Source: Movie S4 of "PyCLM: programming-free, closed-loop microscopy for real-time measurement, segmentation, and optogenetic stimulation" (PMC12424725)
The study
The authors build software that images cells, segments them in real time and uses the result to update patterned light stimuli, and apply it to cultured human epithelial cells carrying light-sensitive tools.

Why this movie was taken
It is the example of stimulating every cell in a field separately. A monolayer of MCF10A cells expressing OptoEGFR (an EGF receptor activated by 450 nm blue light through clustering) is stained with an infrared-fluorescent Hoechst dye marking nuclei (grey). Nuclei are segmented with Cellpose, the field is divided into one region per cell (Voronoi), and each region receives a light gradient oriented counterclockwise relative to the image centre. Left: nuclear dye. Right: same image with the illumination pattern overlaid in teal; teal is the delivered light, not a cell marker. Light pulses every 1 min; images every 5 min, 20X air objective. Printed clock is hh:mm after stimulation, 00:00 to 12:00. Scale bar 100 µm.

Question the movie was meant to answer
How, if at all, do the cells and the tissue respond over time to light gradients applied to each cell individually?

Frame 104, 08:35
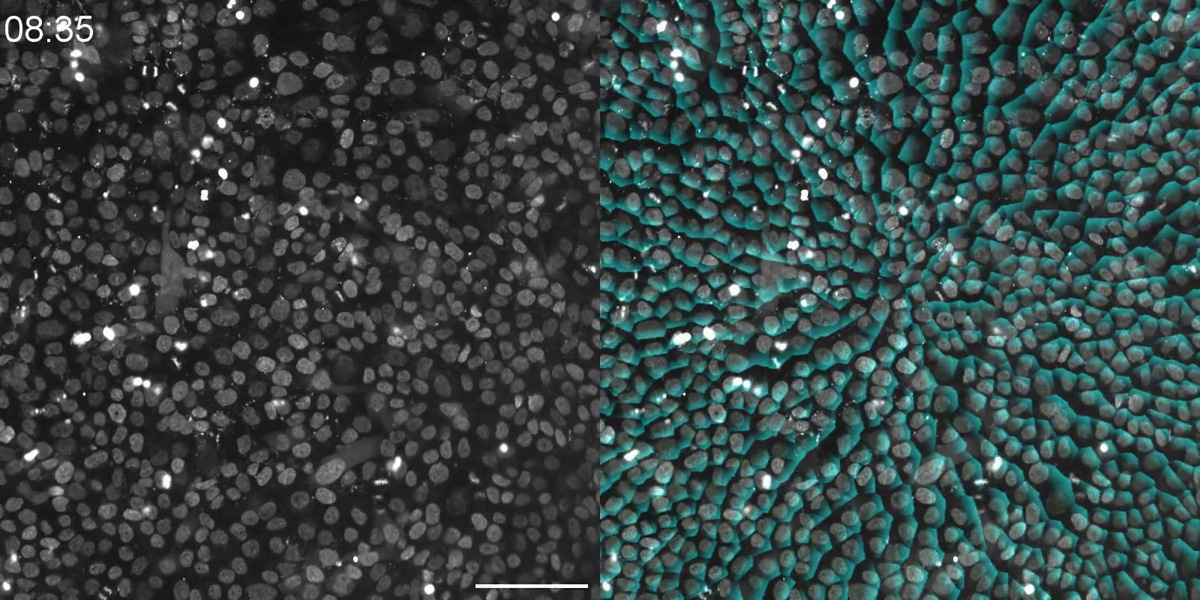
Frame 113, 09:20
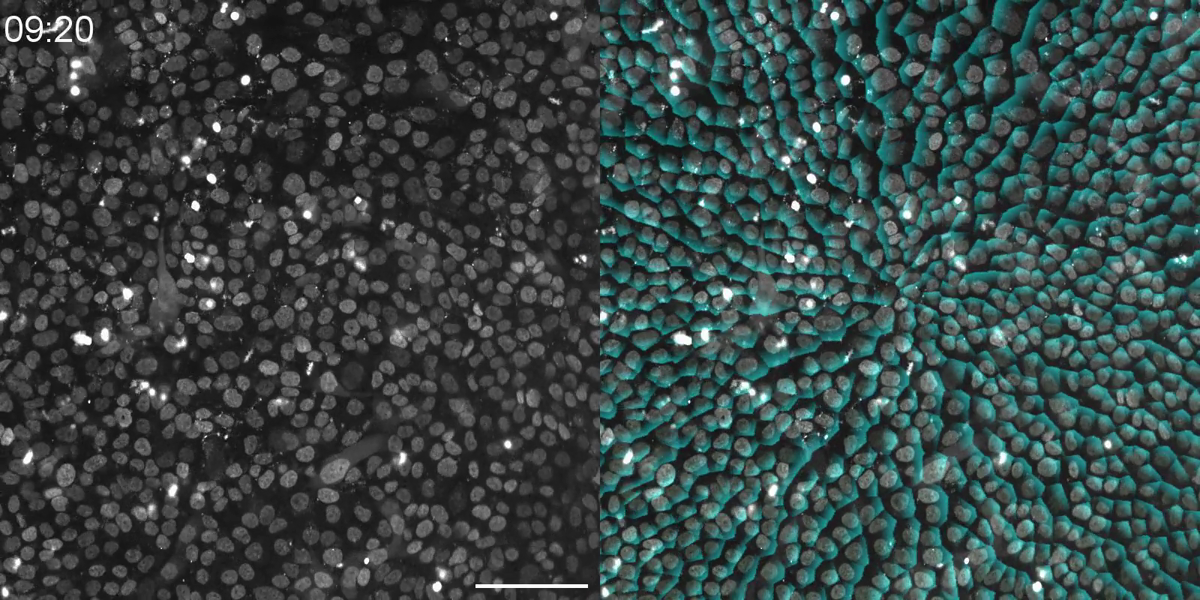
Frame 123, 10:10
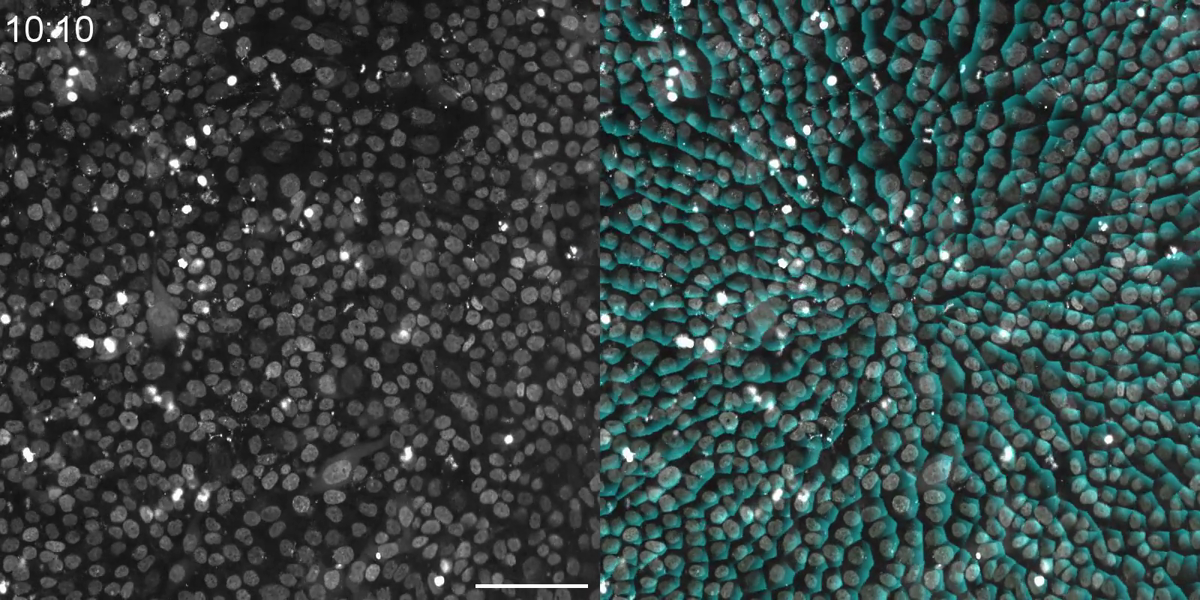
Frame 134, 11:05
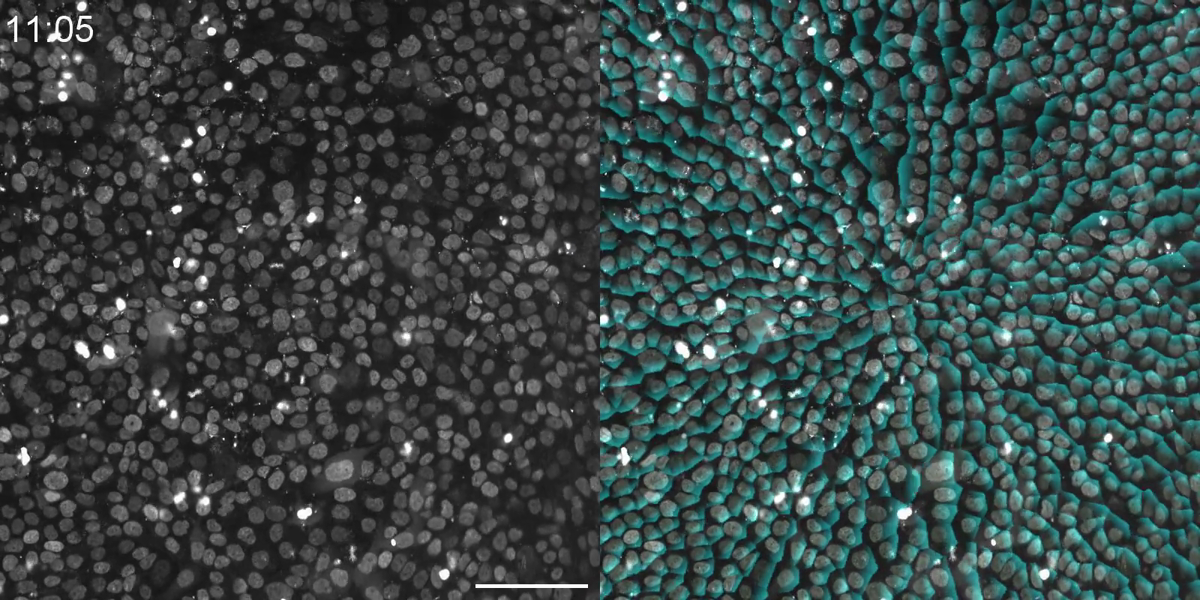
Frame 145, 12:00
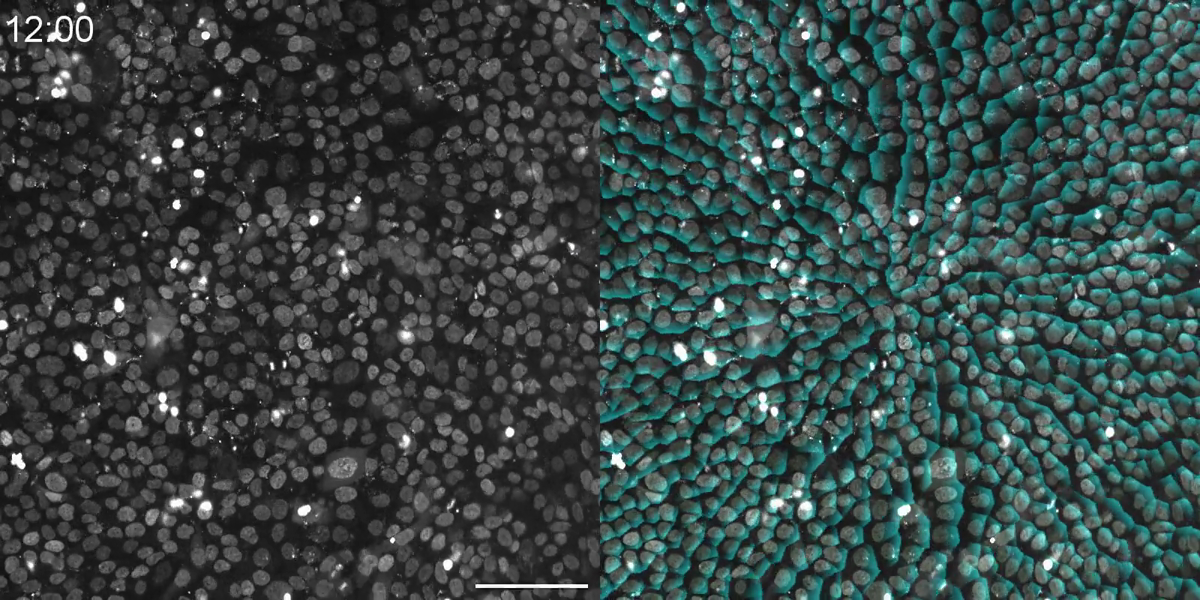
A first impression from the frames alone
Rotation dies from the centre outward while outer cells keep following their cue. Seen (notes 16-18): inner turning falls from about 3 µm/h by 10:10 to below 1 µm/h after that, while outer nuclei still turn at about 5 µm/h and only later slow to 3-4. Density is only slightly higher at the centre, so uniform crowding is a poor explanation. Inference: near the centre, neighbouring cues differ strongly in direction. The core could turn only while junctions are fluid enough to shear or while traction exceeds a threshold. As the sheet matures, the distance over which neighbours' motion is averaged may grow and cancel the conflicting cues. The stalled radius would then report a growing mechanical coupling length.

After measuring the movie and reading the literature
A light-driven tissue whirlpool stalls at its core
In one cell sheet steered by light to circle a point, the cells within about 140 µm of that point mostly stopped circling after ten hours, while equally crowded and similarly lit cells further out kept circling for about another hour before they slowed too.

This is one tissue, and no other vortex movie is available to repeat it. The cause is untested.

Every cell in the sheet is told by light to move counterclockwise around the middle of the field. The first reader saw rotation die at the centre while outer cells carried on. That is there. Within 100 µm, speed along the circle falls from 6.5 µm/h at 4-6 h to 3.7 at 8-10 h and 0.8 after 10 h. At 100-150 µm it stays near 6 until 9.5 h, then drops to 2.3. Beyond 150 µm it is still 6.3 at 10-11 h, then 4.6. Of nuclei followed across the change, 31 of 49 at 100-140 µm fell below half speed, against 24 of 92 at 150-200 µm, and the inner zone was slower in 11 of 12 sectors. Image correlation without tracking agrees, and a synthetic core rotation is recovered. Core cells still wander at about 6 µm/h but no longer follow the cue.

"From the centre outward" is weaker. Before 10 h the slowest zone was off-centre, and after 10 h the fitted circle, though best on the pattern centre, could have a radius of 60-220 µm. The innermost part had been slowing since about 6 h, so its own step at 10 h is not significant.

Density, cue direction and time in the light do not separate core from ring. Cue strength weakens somewhat in the innermost 100 µm, but not clearly at 100-150 µm.

The proposed mechanism is partly supported. Averaging neighbours' cues over a growing length would at most turn the core like a turntable. At 10-11 h the core lags a turntable by about 3 µm/h, and velocity fluctuations become shorter-ranged, not longer. By 11-12 h the profile is close enough to a turntable that late coupling growth remains possible. A threshold failure where cues disagree fits better, but it is inference: the core is not more solid than the ring. Under parallel waves (Movie S2) the centre keeps moving, though waves are a different cue.

The paper reports slower interior rotation (Fig. 3D) and late mean slowing (Fig. 3C, to about 9 h) separately; the figures and supplement do not show the core stall. The nearest outside result, rotating T84 colonies, has a slow core that follows the rim in time (PMC9943890). A chance disturbance on the core keeps about 38%. The authors' other four tissues, split by radius and hour, would decide it.

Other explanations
1. Ordinary slowing plus a chance local disturbance that lands on the core (about 38%). For: n=1; large slow patches move about earlier; the slow zone was off-centre until 9.75 h. Against: 11/12 sectors and persistence to 12 h.
2. Growing linear coupling length alone (about 10%). Wrong profile at 10-11 h; allowed at 11-12 h.
3. Weaker cue in the core (about 7%). Displayed gradient in r<100 µm falls 139 to 103 (6 to 12 h) against 133 to 109 at 200-268 µm; at 100-150 µm it stays about 113-131 while rotation falls by about two thirds; orientation unchanged. True delivered light is not measured.
4. Crowding (about 3%). At 10-12 h, 22.9-24.4 nuclei per 10^4 µm2 at 60-150 µm, 23.6-24.6 outside; r<60 µm is slightly higher, 25-26.
5. Fresh arrivals outside (about 1%). Back-traced flow: nearly all cells at 150-235 µm had been in view since the start (at 150-200 µm, 376 of 376 across three time samples), still turning at 4.7-6.8 µm/h.
6. Tracking, drift, focus or pattern-centre artefact (about 1%).

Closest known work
Nearest: PMC12424725 (source, opened): same tissue and cue; slower interior and late mean slowing shown separately. Left as new: the interaction, a core that loses rotation at about 10 h while the ring continues, in one tissue.
PMC9943890 (passages read): T84 colonies rotate faster at the rim than core, but both follow the same time trend. Differs: self-generated rotation, no parting of rim and core.
PMC4686989 (passages read): model of confined rotation; solid-like sheets linear in radius, fluid ones saturating. No arrested core in passages read.
PMC8307614 (passages read): strong E-cadherin coupling makes sheets resist an external cue; uniform cue, failure at the leading edge.
PMC7075903, PMC7404176 (abstracts only): monolayer velocity correlations; jamming with maturation.

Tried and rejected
Drift, focus, off-centre pattern and small-radius insensitivity. Density. Cue strength and direction. Exposure age. Rigid or viscous profile at 10-11 h. Growing fluctuation correlation length, not seen. A uniquely solid core, not seen. A step in the 30-100 µm zone alone, not significant. A tightly centred, smoothly growing slow disc, not established by tile bootstrap.

